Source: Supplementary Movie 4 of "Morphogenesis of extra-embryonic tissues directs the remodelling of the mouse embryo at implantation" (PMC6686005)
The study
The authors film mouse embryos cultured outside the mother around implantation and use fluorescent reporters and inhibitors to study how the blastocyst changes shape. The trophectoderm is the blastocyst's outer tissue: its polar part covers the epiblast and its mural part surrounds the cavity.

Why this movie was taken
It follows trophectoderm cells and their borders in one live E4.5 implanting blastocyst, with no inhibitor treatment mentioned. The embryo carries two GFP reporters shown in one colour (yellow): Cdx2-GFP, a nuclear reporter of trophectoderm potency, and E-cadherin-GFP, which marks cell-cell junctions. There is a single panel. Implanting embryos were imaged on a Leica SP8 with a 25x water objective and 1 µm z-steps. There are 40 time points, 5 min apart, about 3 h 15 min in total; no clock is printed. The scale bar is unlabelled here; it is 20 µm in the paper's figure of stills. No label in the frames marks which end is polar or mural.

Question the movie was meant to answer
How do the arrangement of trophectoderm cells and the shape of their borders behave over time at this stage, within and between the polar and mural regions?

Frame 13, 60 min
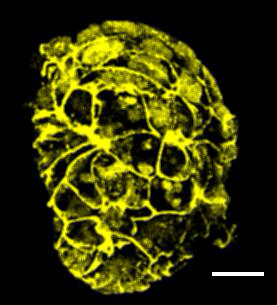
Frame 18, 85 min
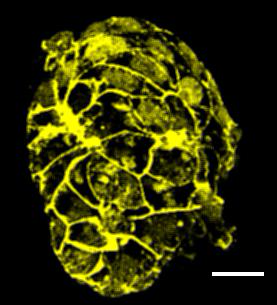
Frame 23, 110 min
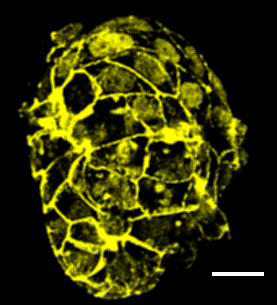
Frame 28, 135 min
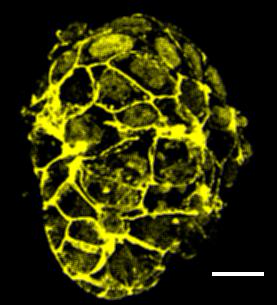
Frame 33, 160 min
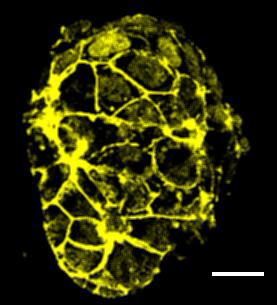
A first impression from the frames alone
A free E-cadherin-rich bar lasts over an hour inside a dark cell, then joins the forming line at a vertex. Seen: a bright elongated bar, roughly 5-8 µm long, stands apart from any outlined border in the close-ups from about 55 to 125 min. At 130-140 min the adjoining border kinks and the lens cell's corner meets the bar's end, and by 150-155 min the bar is a thick stretch of the aligned line. The notes follow the kink and the shortening contact but not this structure. Inference: it could be a junction plaque or fold acting as an anchor toward which the border is drawn, a finger-like protrusion of the lens cell reaching under the dark cell, or a junctional remnant. If real, the line may be assembled partly by joining a pre-existing adhesive structure rather than only by straightening existing junctions. The main alternative is a tilted or deeper border coming into view.

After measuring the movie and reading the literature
Bright adhesive spur lies where boundary forms
In one implanting mouse embryo a short bright streak of the adhesion protein E-cadherin separates from an existing cell border, comes to touch a neighbouring cell, and later lies in the straight line forming between two tissues, but one flattened view cannot show whether it is more than an ordinary border seen at an angle.

What cannot be tested comes first: there is no z-stack, membrane label, tension readout or ablation, no second movie of this event, and only one bar in one embryo (n = 1). Whether the bar guides the boundary, or is simply part of it, is therefore open.

As the mouse blastocyst implants, the border between polar and mural trophectoderm straightens. The first reader saw a bright E-cadherin bar inside a dark cell on that future line and proposed a free structure toward which the line is drawn.

The bar is real: it is followed for about 17 consecutive frames, far above a nearly black background. It is less free than described. Before 55 min it is a bulge on the dark cell's upper border. It is strictly isolated in only 6 frames, 60-80 and 90 min, when it is 5-7 µm long. By 90-95 min its right end abuts the lens cell's left border in projection, the gap falling unevenly from 1-3 µm to about 0.4 µm. That is 35-45 min before the kink, although the contact stays partial. The left tip is free until about 145 min. Between 135 and 155 min the upper border comes from 5-6 µm to within 2 µm, and the bar then lies in the line.

Two checks weaken a special role. A search for isolated bright elongated objects finds others in 36 of 40 frames, including pieces of the dark cell's own lower border in 9. That border may really be breaking up, so this shows only that looking free is not diagnostic. And Fig. 2c, a separately rendered view of this embryo, shows the object on the upper border, then detached, then as a spur running to the lens cell's border. The simplest reading is a fold or tilted wall of junctional membrane (inferred, about 65%). Against it, the bar looks detached in both views at about 1 h and is unusually bright and thick.

The paper reports line formation, wider junction angles and actomyosin. It pictures the bar, but the text, legends and review passages read do not mention it. None of the four other movies viewed can test it. The nearest papers opened are the source and PMC7816124; searches of titles and abstracts found no equivalent, a weak negative.

By eye, Fig. 2c's clock fits about 10 min per frame, not 5, so durations may double.

Overall: a partly confirmed single event, an untested interpretation and low interest.

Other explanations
(1) Lens-cell protrusion carrying E-cadherin that guides the new contact (about 15%). For: tip projects at 130-145 min and in the 4 h panel. Against: not joined to the lens cell in f13-17 and it came from the upper border. Needs a membrane label; not available.
(2) Truly isolated plaque or remnant that anchors and pulls the border (about 8%). For: isolated in 6 frames; the upper border later closes on it. Against: it abuts the lens border before the kink. Needs myosin/tension data or ablation; not available.
(3) Intracellular body, debris or another layer overlapping in projection (about 10%). For: blob-like on release; other isolated bright objects in 36 of 40 frames. Against: it ends continuous with the line in two renderings. Needs z-data; the parallax attempt was not usable.
Noise or display artefact (about 2%): about 17 consecutive frames plus the published figure speak against it.

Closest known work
PMC6686005 (source; opened): nearest. Same embryo, same boundary, bar pictured; left over as new is only the description of the bar's origin, order of contacts and final place.
PMC7816124 (opened, passages): same group's follow-up on trophectoderm mechanics; cites the boundary; no such structure in the passages read.
Not opened, abstract openings only: PMC8265563 (review, adherens junctions in collective movement), PMC12951602 (Drosophila boundary, cables and divisions), PMC8995095 (sub-apical lateral protrusions in chick neuroepithelium, resembles rival 1).
None of the search results' titles and openings describes an adhesive bar joining a trophectoderm boundary; a weak negative.

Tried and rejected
Parallax between the movie and Fig. 2c as a depth test: a rough by-eye estimate gave no consistent depth because frame matching was too uncertain; no depth is claimed. Fig. 2c could not be registered computationally (figure pixels are not in the sandbox). Profile lengths are unusable where bar and borders merge (f20-24, f31). Movie 5's curled actin was considered as a repeat and rejected because it changes shape every frame and vanishes. The lower-border control cannot separate a display effect from true junction break-up. All 40 calls were used, so no further test could be run for this revision.

